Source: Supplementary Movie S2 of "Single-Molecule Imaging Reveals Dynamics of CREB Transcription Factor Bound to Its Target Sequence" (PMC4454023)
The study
The authors image single molecules of the transcription factor CREB, on DNA-coated glass and in living cell nuclei, to measure how it interacts with DNA. CREB's known target sequence is CRE; it binds there as a homodimer.

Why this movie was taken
It is the DNA-sequence comparison in the cell-free experiments. There are no cells. The cover glass of a flow cell carries short double-stranded DNA with the κB sequence, the recognition site of a different transcription factor, NF-κB, instead of CRE. Wild-type human CREB1 fused to HaloTag, made by in vitro transcription/translation and labelled with the red dye TMR, is loaded in buffer. Total internal reflection fluorescence (TIRF) microscopy lights only a thin layer at the glass, so bright spots are TMR-CREB at or very near the surface. The DNA is not labelled. Single panel, greyscale, acquired at 10 frames per second and played in real time; about 51 distinct frames, many shown more than once. No clock or scale bar is visible.

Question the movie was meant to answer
How do individual TMR-CREB spots behave on a surface coated with κB DNA, and how long does each stay in place?

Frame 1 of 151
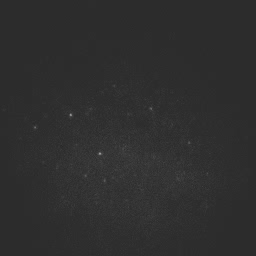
CREB is a bZIP transcription factor: two copies zip together through their leucine zippers, and their paired basic regions grip the DNA major groove. In other work, the dimer recognises the palindromic CRE, TGACGTCA, through base-specific contacts. The κB sites on this glass lack that motif and normally serve NF-κB, so CREB's positively charged basic region should have mainly weak, backbone-based attraction to offer. The movie probes whether such encounters hold the protein, and for how long. A freely diffusing CREB moves too fast to form a sharp spot in a roughly 100 ms frame, so a compact TMR spot means a molecule held nearly still at the surface.

At the start, CREB occupies the surface sparsely. Roughly eight to ten molecules or small complexes stand out, two of them clearly brighter, over a faint haze that probably includes unbound CREB passing through the lit layer. The brighter spots could be dimers with two dyes, while the dimmer ones could carry one dye, have stayed only part of the exposure, or sit in weaker illumination. One frame cannot separate brief κB contacts from CREB stuck to bare glass, nor give any residence time; persistence in the coming frames will begin to do that.

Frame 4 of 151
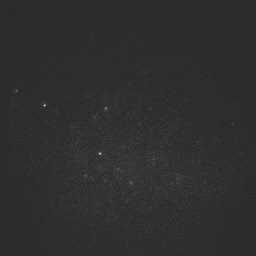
CREB is turning over quickly on the κB surface: most molecules land, stay for about one exposure, and are gone. Over three successive distinct exposures, roughly 0.2 s, one of the two brightest original molecules vanishes by the second exposure, while new ones appear at previously empty sites by the third. One molecule is dim, then very bright, then barely visible at the same place, as expected if it arrived partway through one exposure and left early in the third, a stay of about 0.1–0.2 s. This supports partial exposure as one cause of dim spots. Such brief stops fit weak backbone contacts that release before any lasting grip forms, although blinking or bleaching could also end a spot.

A minority behaves differently: one bright molecule and a dimmer one nearby hold position throughout, while a third dim neighbour fades but remains detectable. They may be CREB adsorbed to glass or unusually stable DNA contacts; this interval cannot separate them.

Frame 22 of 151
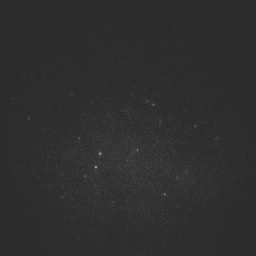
CREB keeps sampling the κB surface in short visits over this 0.6 s. Of the bright molecules present at the start, one fades over one exposure and is gone by the next. Another brightens, dims and disappears within about 0.3 s. New molecules land elsewhere, including one just below the persistent bright molecule that is dim and then bright, as if it arrived partway through an exposure.

The bright molecule stays fixed in all the exposures so far, about 0.8 s, so TMR can survive that long here. This makes release the likelier explanation for most disappearances, though one molecule cannot rule out bleaching. A small long-lived class is also emerging: two dim sites toward the opposite side of the field recur in most exposures. The bright molecule's two dim neighbours part ways. The one to its lower left nearly vanishes for a single exposure and returns in place, more likely dye blinking or fluctuation near the detection limit than a repeated exact landing. The other, which was already fading, is gone by the next exposure and does not return; the spot that appears there for two exposures is clearly offset, so it is a separate landing or a short hop. Sticking to glass could produce the long-lived class as readily as tighter κB contacts.

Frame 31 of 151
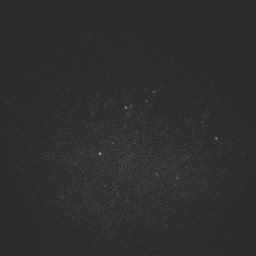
CREB's short visits to the κB surface go on, with landings and losses scattered rather than synchronised, as expected of independent molecules releasing at random. The molecule that had just landed below the persistent bright one is gone by the next exposure, so it stayed only about 0.1–0.2 s, and several others vanish with it. Few bright molecules remain for that exposure. Four then appear almost together in the upper part of the lit area: one is lost within an exposure, while three last into the next, two of them at half their brightness or less. One of these occupies a site where a CREB had been visible until an exposure or so earlier, so it may be a blinking molecule rather than a new landing. Such a lull and cluster are probably chance in sparse binding.

The persistent molecule has now held for about 1.1 s with little loss of signal, strengthening release over bleaching as the main reason for short visits. Its dim lower-left neighbour, held since the start, is lost in the last exposure after about 1 s, so the long-lived class also ends by release, blinking or bleaching. Among the other long-lived dim sites, one far to the right brightens without moving. A second labelled CREB could have joined there, but dye fluctuation is equally possible. Nothing yet distinguishes κB binding from glass adsorption.

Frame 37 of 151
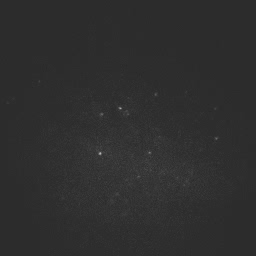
CREB keeps exchanging at the κB surface, with one exposure of heavy loss followed by fresh landings. The three molecules that clustered in the upper lit area are all lost from their sites about 0.1 s later, while another lands above them. By the next exposure that one is gone too, and new molecules stand in the upper area and to the right of the persistent molecule. Two of the newcomers lie close to vacated sites but are offset from them. The DNA is short, so sliding along it is unlikely to explain this; separate landings are the simplest reading, though a molecule could have released and rebound nearby.

The persistent molecule now reaches about 1.2 s, undimmed. The far-right site dims and then partly recovers in place, which favours dye fluctuation over a second CREB joining stably. The two dim long-lived sites at lower left and lower right survive the heavy loss but are now barely detectable, and whether they released or blinked is unclear.

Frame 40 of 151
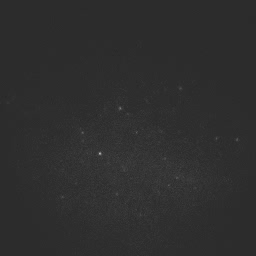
CREB again replaces much of its bound population within one exposure, about 0.1 s, while a few molecules hold on. The newcomer to the right of the persistent molecule is already gone, as are two of the upper molecules, so these stays lasted roughly one exposure. The brightest upper newcomer remains in place but dimmer, so it has either bridged two exposures and left partway through this one, or its dye is fluctuating. New, mostly dim molecules appear at scattered vacant sites, including one beyond the far-right site. This steady exchange is what weak, non-specific DNA contacts would give, though brief touches on glass would look similar.

The persistent molecule reaches about 1.3 s, still bright. The two dim long-lived sites that had nearly vanished are clearer again in the same places, favouring blinking or fluctuation near the detection limit over release and exact rebinding. The far-right site dims once more without moving, in keeping with dye fluctuation.

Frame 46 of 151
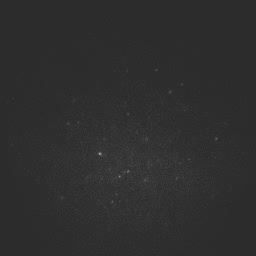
CREB's visits remain short: nearly everything that had just landed is replaced within 0.1–0.2 s. The newcomer beyond the far-right site gives the clearest example. It was dim, then outshone even the persistent molecule for one exposure, and is now gone, as expected if it arrived late in one exposure and stayed through most of the next. A dimer carrying two dyes could explain its peak, but so could a one-dye molecule bound for the whole exposure. The fading upper molecule vanished in the next exposure, favouring release partway through the last.

Below and to the right of the persistent molecule, a faint blurred patch is joined by a sharp spot, then both give way to two spots at offset positions. CREB may be hopping loosely near the surface there, but separate landings fit equally well.

The persistent molecule reaches about 1.5 s, slightly dimmer. The far-right, lower-left and lower-right sites all remain, so the long-lived minority still stands apart, with κB binding and glass adsorption unresolved.

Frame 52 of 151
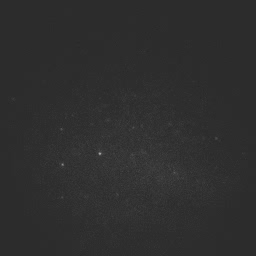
CREB again clears most of its recent contacts within one exposure, but this interval first shows several slightly longer visits. The left of the two spots below the persistent molecule, the dim one above that molecule and one lower down all stay in place and brighten in the next exposure, then vanish together. They probably landed partway through one exposure, stayed through most of the next and released independently, giving stays of about 0.1–0.3 s. Because the persistent molecule remains bright through this loss, a general fall in focus or illumination is unlikely.

New molecules land at two vacant sites to its left, so binding continues. The persistent molecule reaches about 1.7 s, and its slight dimming has reversed, pointing to fluctuation rather than steady decline. The far-right site brightens and dims in place, and the lower-left site remains. The lower-right site disappears, with only an offset dim spot nearby, probably a separate landing; release, blinking and bleaching all remain possible for its loss.

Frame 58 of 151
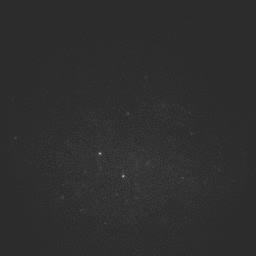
CREB turns over almost completely again, and even its strongest short-lived signals do not mark longer binding. Both newcomers left of the persistent molecule are gone after one exposure. A molecule landing above it then matches or exceeds its brightness, but vanishes by the next exposure, having stayed at most about 0.2 s. A further CREB lands below and to the right, nearly as bright as the persistent one. Two dyes on one dimer could give such peaks, as could a full-exposure stay.

A dim spot remains just below the site the upper molecule left. It was already faintly present beside that molecule, so it is a separate CREB, not the same one hopping. Another very faint spot toward the bottom is also present in all three exposures. It has been detectable there in every exposure since at least 1.2 s, about 0.7 s by now, so it belongs with the long-lived minority rather than with the brief visits.

The persistent molecule reaches about 1.9 s, and the lower-left site remains. The far-right site fades below detection; release, blinking and bleaching are all possible.

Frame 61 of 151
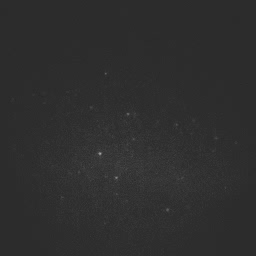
CREB landings outnumber losses across this single 0.1 s exchange, leaving the surface more populated, though mostly with dim molecules. About ten appear at vacant sites, a burst that random, independent arrivals could produce. The bright molecule below and to the right of the persistent one has left after about one exposure. A somewhat dimmer CREB now sits a short way to its left, clearly offset, so a separate landing or a short hop after release are both possible.

The dim upper molecule noted last time holds its place and brightens, now spanning three exposures. If it is one CREB, it was bound throughout the middle exposure yet looked dim there, so partial exposure cannot explain that dimness; dye fluctuation can, as could successive molecules visiting one site.

The persistent molecule reaches about 2.0 s, still bright. The lower-left site and the very faint spot toward the bottom also remain, but their attachment to κB DNA or glass is still unresolved.

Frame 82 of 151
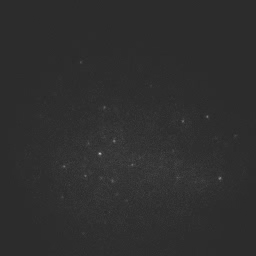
CREB keeps exchanging quickly over this 0.7 s, but several visits now reach a few tenths of a second, extending the tail of short stays. The molecule below and right of the persistent one outshines it in the next exposure, then nearly vanishes. Left of the persistent molecule, a CREB goes from dim to very bright to less bright at one spot and is then gone, bound for about 0.2 s and at most 0.3 s. The offset spot that follows for one exposure could be a hop or a separate landing. Another at upper right appears faintly, then holds a steady brightness for four exposures and is still bound at the end, after at least 0.3–0.4 s. Random release from weak contacts would give such a spread.

Below the persistent molecule, blurred, shifting signal recurs, perhaps loosely held CREB moving within exposures or overlapping brief landings. After a sparse exposure, many new molecules land.

The persistent molecule reaches about 2.7 s, and the lower-left site and the faint spot toward the bottom remain. Three dim sites return in place after going dark: the far-right one, the one well to the right that had been dark for seven exposures, and the persistent molecule's lower-left neighbour, dark for about 1.6 s. Blinking would explain such exact returns, and makes permanent bleaching unlikely for the earlier losses, but a fresh CREB landing on the same sticky or DNA-rich spot would look the same. κB binding and glass adsorption remain inseparable.

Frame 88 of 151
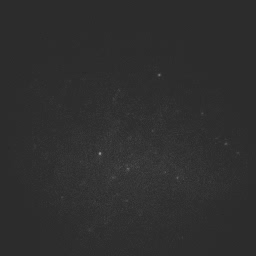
CREB sheds much of the recent burst of landings within one exposure. About ten contacts disappear, including two bright ones, while only a few molecules arrive. Independent weak contacts would decay this way once a chance cluster had landed, with no shared trigger needed.

Two visits outlast the rest. A molecule at upper left stays for a second exposure, and the one at upper right dims and then releases, probably after about 0.5 s in all. Its steady level followed by a part-bright last exposure fits one CREB that left partway through. A dim CREB then appears just offset from the upper-right site, so either a hop or a separate landing is possible. Of the new arrivals, two bright ones leave after one exposure, but one near the right edge stays and brightens. Another bright one lands at the top.

The persistent molecule reaches about 2.9 s, somewhat dimmer in the last exposure, which is still within its earlier fluctuation. The lower-left site and the faint spot toward the bottom hold position, as does the dim site well to the right of the persistent molecule, which brightens. The persistent molecule's lower-left neighbour goes dark again after two exposures. The split between brief and long stays therefore continues, with the cause of the long stays still open.

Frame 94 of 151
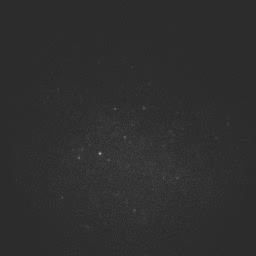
CREB trades places again on the κB surface over about 0.2 s, with a round of bright landings followed by near-complete release. In the middle exposure several molecules land at vacant sites, including strong ones above-right and below-right of the persistent molecule. Only the above-right molecule stays into the next exposure, where it is dimmer, either because it released partway through or because its dye fluctuated. Dimmer newcomers then land elsewhere, including one just left of the persistent molecule.

The molecule near the right edge holds its site for at least three exposures and is then lost, another stay of a few tenths of a second. The bright one at the top gives way to faint, offset signal before disappearing, perhaps loosely held CREB near the surface or new, brief landings.

The persistent molecule regains its brightness at about 3.1 s, so its recent dimming was fluctuation rather than bleaching. The lower-left site and the dim site well to the right also remain, the latter weaker. Their attachment is still unresolved.

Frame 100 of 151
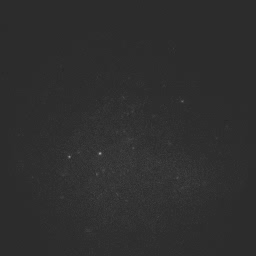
CREB goes through another full round of landing and release in about 0.2 s. The molecules left, above-right and in the upper area all let go within one exposure, while roughly ten others land at vacant sites, including a bright one well above and to the right of the persistent molecule. Nearly all of these newcomers are gone or barely detectable by the next exposure. A bright CREB then lands left of the persistent molecule. It is offset from the one lost there, with an empty exposure between them, so a separate arrival is likelier than a hop.

The persistent molecule reaches about 3.3 s, still bright. If one random release process gave the usual 0.1–0.2 s stays, a hold this long would be vanishingly rare, so this molecule is probably attached in a different way, either adsorbed to glass or in an unusually stable DNA contact. The dim site well to its right stays weak but fixed, and the lower-left site fades to near the detection limit. A molecule toward the bottom fades, then disappears; release, blinking and bleaching all remain possible.

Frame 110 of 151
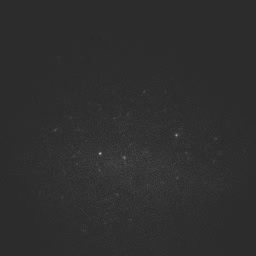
CREB keeps renewing its contacts over about 0.3 s, though the brightest visits here span two or three exposures. The molecule left of the persistent one holds its site, dims and is then lost, probably by leaving partway through its second exposure. A newcomer to the upper right is dim, then about as bright as the persistent molecule, then slightly dimmer but still bound: a late landing followed by a stay of at least 0.1–0.3 s. Another lands just right of the persistent molecule and brightens in the next exposure. In contrast, the molecule at far upper right and one newly landed near the top each disappear within an exposure.

The persistent molecule reaches about 3.6 s, still bright. The dim site well to its right drops out for one exposure and returns in place, favouring blinking over release and exact rebinding. The lower-left site and a faint spot toward the bottom remain near the detection limit. The same two classes thus persist, and κB binding cannot yet be told from adsorption.

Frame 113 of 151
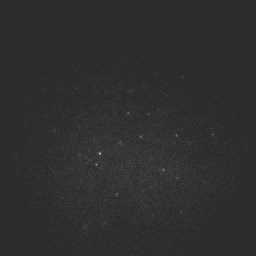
CREB landings outnumber losses in this single 0.1 s exchange. The molecule just right of the persistent one releases after two exposures, a stay of at most about 0.2 s. Newcomers appear at vacant sites above and well to the right of the persistent molecule, mostly dim, as expected if many arrived partway through the exposure. One lands just below it, offset from a faint spot that has gone, so a short hop or a separate arrival are both possible.

The upper-right visitor holds its site for a fourth exposure but is clearly dimmer. If it is one CREB, it stayed through both middle exposures, giving about 0.2–0.4 s so far; it may have left partway through this one, or its dye may be fluctuating.

The persistent molecule reaches about 3.7 s, still bright. The dim site to its right and the lower-left site remain, and the faint spot toward the bottom brightens in place. That favours dye fluctuation on a held CREB, though a second molecule joining remains possible.

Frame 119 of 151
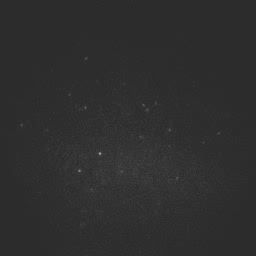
CREB renews most of its contacts over this 0.2 s. The molecules just below the persistent one and at lower right release by the middle exposure, and many others land at vacant sites across the surface, including a bright one at lower left of the persistent molecule in the last exposure.

The upper-right visitor is gone from its site in the middle exposure, so its dimming is best read as departure partway through an exposure, ending a stay of about 0.2–0.4 s. A dimmer CREB appears a short way to its left in the middle exposure and a fainter one close by in the last. Short hops after release could produce this, but separate landings fit equally well. Nearer the persistent molecule, above and to its right, a different CREB that was already present at the start brightens in the next exposure and is faint in the last, a late landing and early release giving about 0.1–0.3 s.

The persistent molecule reaches about 3.9 s, still bright. The dim site well to its right holds. The lower-left site and the faint spot toward the bottom, both held for more than 2 s, disappear: the first by the middle exposure, the second nearly so there and completely by the last. Release, blinking or bleaching could end either, and their nearly joint loss may be coincidence.

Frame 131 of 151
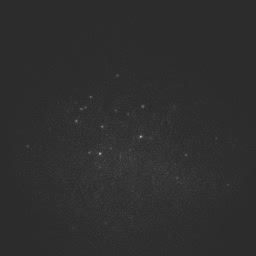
CREB goes through another round of release and landing over about 0.4 s, ending with a burst of mostly dim arrivals above the persistent molecule. The bright molecule at its lower left holds for one more exposure, then lets go with the topmost one, whereas an upper-left CREB keeps its site through all five exposures. That is at least 0.3 s if it is one molecule, and it dims as another appears beside it.

Above-right, the site of the faint spot seen last time is dark for two exposures, then signal returns in place and matches the persistent molecule. A CREB that blinked could explain this, giving a longer hold than its visible stay; so could a new CREB landing within the same resolvable spot. Left of the persistent molecule, a sharp spot gives way to an offset, blurred one that then sharpens: a hop or separate landings.

The persistent molecule reaches about 4.3 s undimmed, and the dim site well to its right remains. The lower-left site and the faint spot toward the bottom stay dark throughout, so their losses were not brief blinks.

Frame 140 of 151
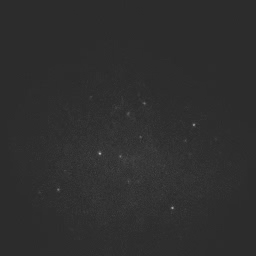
CREB mostly keeps its contacts brief over this 0.3 s. Much of the upper burst is gone by the next exposure, while several other stays span two to four exposures. The above-right molecule brightens past the persistent one, holds for two exposures, then drops sharply in place. A two-dye dimer losing one dye, departure partway through the exposure, or dye fluctuation could each explain this.

At lower left, a CREB goes from faint to bright and remains, and one far below-right does the same at the end, as expected for late landings. A dim molecule just right of the persistent one recurs for at least three exposures. Toward the bottom, three successive spots shift upward and grow fainter. Loosely held CREB hopping between DNAs could do this, as could separate landings.

The persistent molecule reaches about 4.6 s, still bright, so these few longer visits do not close the gap between the two classes. The dim site well to its right, held since early in the movie apart from dark gaps, disappears at the first exchange here and stays dark; release, bleaching or another long blink could each account for it. The persistent molecule is now the only one of the early long-lived group still clearly in place. κB binding and glass adsorption stay unresolved.

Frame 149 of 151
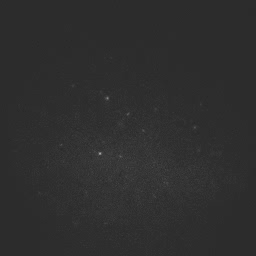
CREB ends the movie still exchanging quickly on the κB surface, and one visit here shows a whole cycle. The molecule far below-right of the persistent one brightens again, briefly outshining it, then becomes dim and disappears without moving. Counting its faint first appearance, it probably landed and left partway through exposures, staying about 0.2–0.4 s. A bright upper-right CREB lasts one exposure at its site, and another bright arrival above-right of the persistent molecule also goes within one.

The dim CREB just right of the persistent molecule has now recurred for at least six exposures, roughly 0.5 s, while one above it holds for all four here. These lengthen the tail of short stays. The dim site well to the right stays dark.

The persistent molecule reaches about 4.9 s, still bright. Most CREB therefore touches this surface only briefly, as weak non-specific contacts would predict. Comparison with CRE-coated and DNA-free glass would be needed to separate κB contact from adsorption.

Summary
CREB grips DNA as a dimer, and in other work it recognises CRE through base-specific contacts. On κB DNA it should have mainly weaker attraction to the DNA backbone. In this cell-free assay, TMR-CREB kept landing on and leaving the surface throughout about 5 s. Only a handful to about fifteen molecules were distinct in any exposure (about nine at 0 s, about fifteen at 2.7 s). Of about 127 clearly visible visits, 70 lasted one exposure and 29 two, so most stays were about 0.1–0.2 s, with a tail reaching about 0.4–0.6 s. Landings and losses varied from exposure to exposure without lasting build-up or depletion, as expected of independent molecules.

One bright molecule instead held its site from 0 to at least 4.9 s, fluctuating but not fading. A few dim sites lasted or recurred in place for seconds. The lower-left one and a very faint one toward the bottom were lost at about 3.8 s, and the one well to the right, dark for seven exposures midway, was last seen at about 4.3 s. Most CREB thus made brief contacts, while a small minority appeared to be held differently.

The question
Partly. Most TMR-CREB spots appear, stay fixed and vanish within about 0.1–0.2 s, and some last a few tenths of a second. Frames 1–4 and 82–88 show rapid loss; frames 140–149 show one visit of about 0.2–0.4 s from landing to loss, and frames 70–85 one of about 0.5 s. The exception stays from frame 1 to frame 149, so its 4.9 s is a minimum.

The paper's companion movie on CRE DNA looks very different: 54 of 61 bright molecules present at its start were still in place about 5 s later, nearly undimmed, against one of six here. TMR therefore usually survives that long, if illumination was similar, so release rather than bleaching probably ends most visits on κB. In the companion movie of the R301L basic-region mutant on CRE DNA, visits are again mostly one exposure long with a few long-held sites, so brief contacts and rare long holds both occur with an altered DNA-binding region.

At 10 frames per second the shortest stays are poorly resolved. The behaviour fits weak, non-specific contact, but the DNA is invisible, so this movie cannot show that CREB touched κB DNA rather than glass. In bulk solution, the isolated CREB bZIP leaves CRE at about 2.4 per second, a mean stay near 0.4 s (PMC11514473), so absolute stays depend on the construct and conditions and the comparison between surfaces matters more.

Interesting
1. One CREB outlasts nearly all others by at least an order of magnitude. It may be denatured protein or an aggregate stuck to glass, or an unusually stable DNA contact. I am confident it is a separate class, but not of its cause. DNA-free glass, competitor DNA and a DNA-binding mutant tested on κB DNA would help.

2. Some signals recur at the same sites: one above-right of the persistent molecule is clear in frames 49, 61–64, 91, 113 and 140–149, and one below-left of it in frames 1–28 and 79–82. About ten clear visits began at a previously used site, against about two expected by chance, but half of these are at sites where a dim CREB may have been held throughout; the rest are at the edge of chance. Blinking CREB, sticky defects or DNA-rich patches could explain this. Confidence is moderate for the dim held sites and low for the others. Labelled DNA would help.

3. Some short-lived spots match or outshine the persistent molecule, so brightness does not predict stay. Two-dye dimers could cause this, as could exposure timing, depth or illumination; confidence is low. Two-colour labelling, bleaching-step counts and a dimerisation mutant would show whether monomers and dimers stay differently.

